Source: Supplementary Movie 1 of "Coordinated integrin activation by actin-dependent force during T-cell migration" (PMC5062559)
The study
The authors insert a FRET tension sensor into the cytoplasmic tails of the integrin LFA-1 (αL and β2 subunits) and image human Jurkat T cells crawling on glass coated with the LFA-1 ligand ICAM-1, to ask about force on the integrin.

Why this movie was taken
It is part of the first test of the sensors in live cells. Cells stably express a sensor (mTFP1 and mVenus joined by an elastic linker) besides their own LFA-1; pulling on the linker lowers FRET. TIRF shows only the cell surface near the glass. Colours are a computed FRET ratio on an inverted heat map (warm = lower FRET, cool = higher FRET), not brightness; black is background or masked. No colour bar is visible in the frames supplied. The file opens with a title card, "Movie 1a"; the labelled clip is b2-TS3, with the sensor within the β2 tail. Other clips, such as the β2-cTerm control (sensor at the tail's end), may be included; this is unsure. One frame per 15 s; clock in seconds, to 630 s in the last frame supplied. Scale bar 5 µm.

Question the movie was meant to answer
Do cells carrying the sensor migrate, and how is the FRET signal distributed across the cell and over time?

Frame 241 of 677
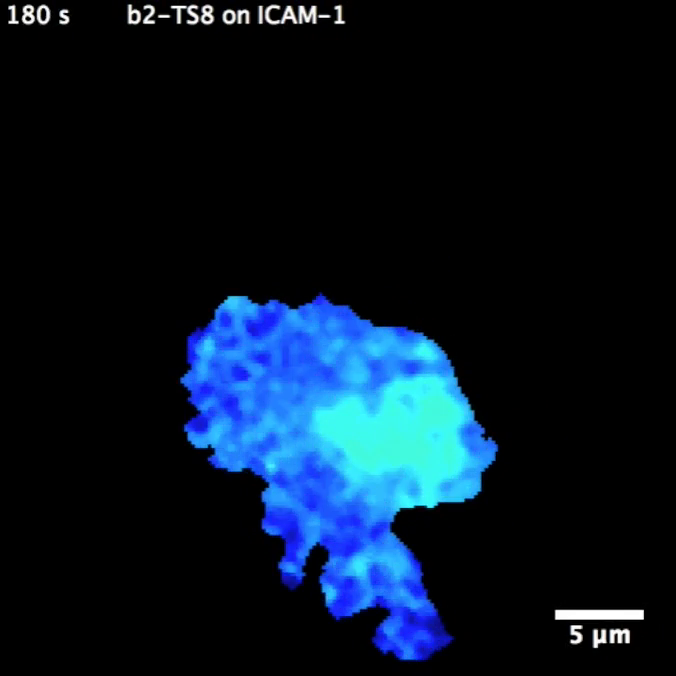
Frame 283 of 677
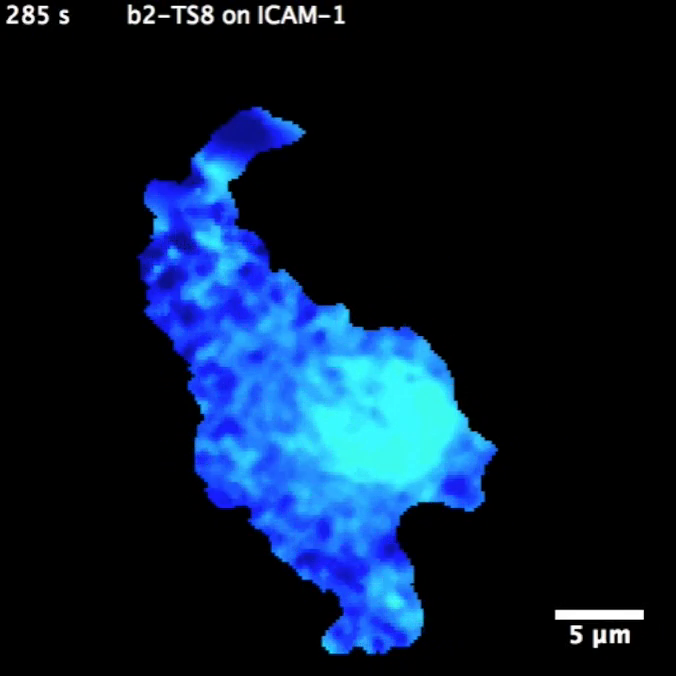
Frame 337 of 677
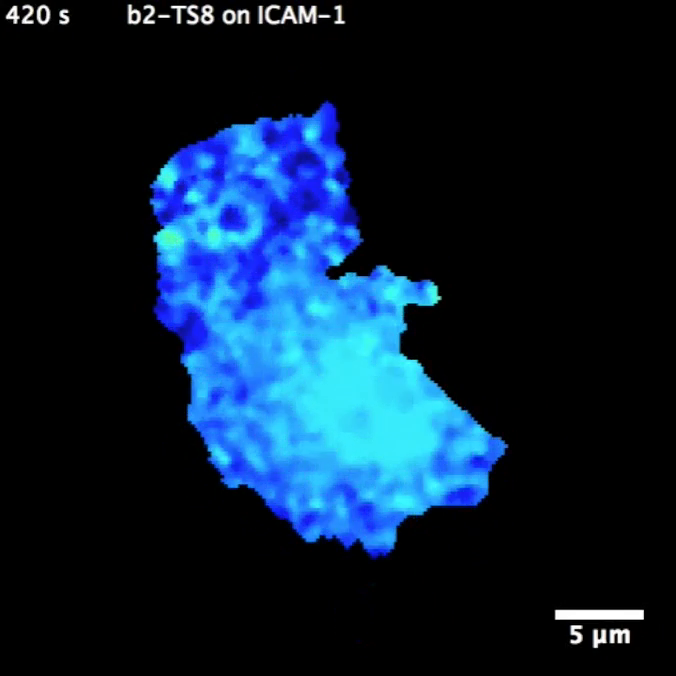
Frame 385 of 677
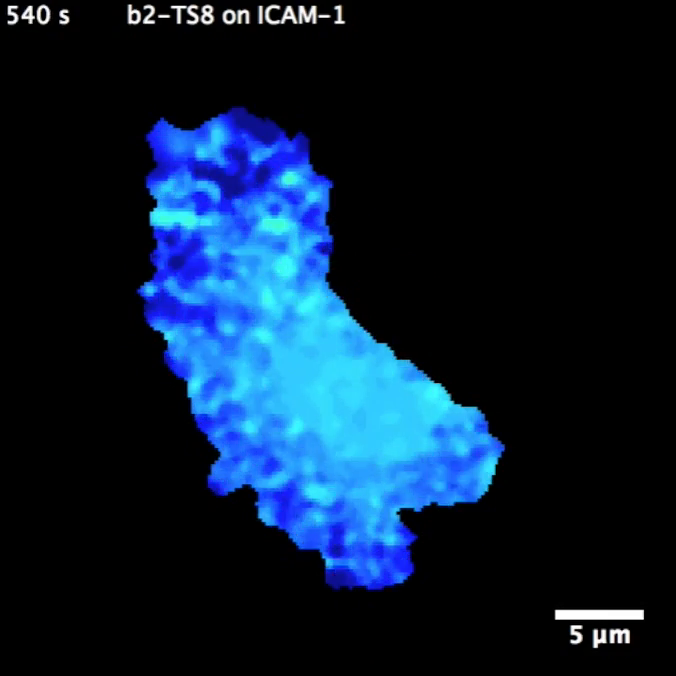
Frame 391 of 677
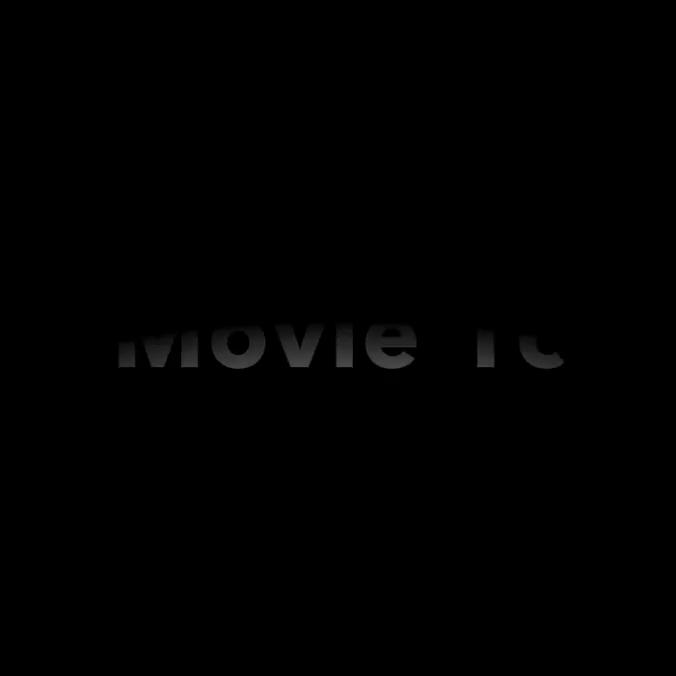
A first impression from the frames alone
A micrometre-scale low-FRET zone forms within about a minute, stays under the body and is unusually even. Seen in frames: from about 45 to 90 s a low-FRET zone grows from a short streak to a patch several micrometres across. It stays with the body to 540 s while arms extend and withdraw elsewhere, and its ratio eases slowly and almost uniformly. Established knowledge: migrating T cells can concentrate high-affinity LFA-1 in a mid-cell focal zone, so a body-centred load zone is plausible. Inference: evenness and uniform recovery are hard to get from many separately loaded integrins, and fit better a dense or internal sensor pool, a nucleus or organelle pressing membrane to the glass, or detector saturation. Either answer matters: it is a force-bearing zone that avoids the leading edge, or a trap in reading ratio maps.

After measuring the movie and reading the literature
A force-like patch in a force-blind control cell
In one crawling T cell a smooth patch that looks like pulling on the integrin appears under the cell body, but this cell carries the control sensor that should not feel force, and the patch is best explained, though not proved, by over-bright camera pixels followed by the bleaching correction.

What could not be tested comes first. The raw donor and FRET images are not published, so nobody can see from this movie whether the camera was saturated. Everything below concerns one cell.

A Jurkat T cell spreads on ICAM-1, and under its body a smooth patch of apparently low FRET appears, the colour normally read as pulling on the integrin. The patch is really in the movie: a streak at 45-60 s, a clear zone by 75-90 s, 14 um2 at 90 s and 48 um2 at 540 s, staying under the body while arms come and go.

The label b2-TS8 settles the main question. TS8 is the old name for cTerm, the sensor at the very end of the beta2 tail (also Suppl. Fig. 5, a check, and Fig. 7h). It lies beyond the talin and kindlin sites, and cytochalasin D hardly changes its FRET (Fig. 4c). The first reader said the same zone in the tail-end control would refute load, and that is what this clip is. I hold this part at about 95%.

The cause is less certain. From 90 s the ratio values pile up at a low-FRET ceiling: in 26 of 31 frames fewer than 1.5% of pixels lie above it, and it softens in the last frames. The ceiling drifts to higher FRET in 30 of 30 intervals, while the rest of the cell stays flat. The authors divide each frame by one whole-cell bleaching curve. A ratio pinned by saturated channels could not fall with bleaching, so the correction would push it upward.

Two measurements go against this. The drift, 6% from 90 to 330 s, is much slower than the 22% correction in Movie 7's cell, and it extrapolates to a ratio of 1.15 rather than 1. Other cTerm cells had moderate mean intensities. Evenness does not help either, because two other clips have similarly even areas. I therefore put saturation at about 60%, and a bright internal pool that bleaches slowly at about 25%. A fixed TS6 cell with a smoother, lower-FRET centre (Fig. 2e, a check, by eye) could fit either.

The zone appeared in none of four other movies opened; the one other cTerm cell has only a gradient. Suppl. Fig. 6a reports higher cTerm FRET near protruding edges, but the paper does not mention the zone. Its force values use first frames, where the zone is absent. The nearest opened paper, PMC9009774, already warns of false rises from bleach correction. This is a caution about one control clip, not a new force-bearing zone.

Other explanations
Bright internal or perinuclear sensor pool, or membrane pressed down by the nucleus, without clipping (about 25%). For: body-centred, grows with spreading, many photons give an even ratio; a pool that bleaches slower than the cell average would also drift upward, and the slow drift fits this as well. A fixed TS6 cell (another sensor that does not respond to force) has a smoother, lower-FRET centre by eye (Fig. 2e). Against: a sharp ceiling is not expected. Not excluded.
Faster acceptor bleaching in the body with fresh sensor in the arms (about 8%). For: the Movie 3b/7 gradient; cTerm ratio correlates with protrusion, about 0.35-0.47 (Suppl. Fig. 6a). Against: it should deepen, and this zone fades in 30 of 30 intervals.
Autofluorescence or background (about 4%). Against: onset within about 45 s.
Real force in a mid-cell zone (about 3%). Against: control sensor; cTerm FRET is nearly unchanged by cytochalasin D (Fig. 4c) and does not follow active-LFA-1 antibodies (Fig. 5d,e). These tests are on other cells.
Video compression alone (under 1%): cannot make the ceiling drift.

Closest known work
Nearest: PMC9009774 FRET-IBRA (opened). Same: bleach correction can overcorrect and create a false rise in signal. Differs: no pinned pixels, no tension sensor. 
PMC8418531 (opened): false gradients in ratio images from noise and background at thin edges; here the trap would be at the bright body. 
PMC5062559 (source, opened): same movie and correction; zone and saturation not reported. 
PMC5943560 LFA-1 review (opened): high-affinity LFA-1 and force; passages read describe no such zone. 
The source cites high-affinity LFA-1 under the midbody or front; those papers were not opened. Six searches gave no direct report. 
What is left as new: only that this published control clip shows such a patch; the kind of trap is ordinary.

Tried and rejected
Evenness as proof of clipping: rejected, since two other clips have similar even areas and local SD at matched colour is not lower here. Matching the drift to Movie 7's correction: right direction, but about three times too slow (time constant about 3,800 s against 1,140 s) and extrapolates to 1.15, not 1.0; I had first called the size a fit and withdraw that. Faster body bleaching: rejected because the zone fades. Repeat in another cTerm cell: gradient only. One run returned nothing and was redone.

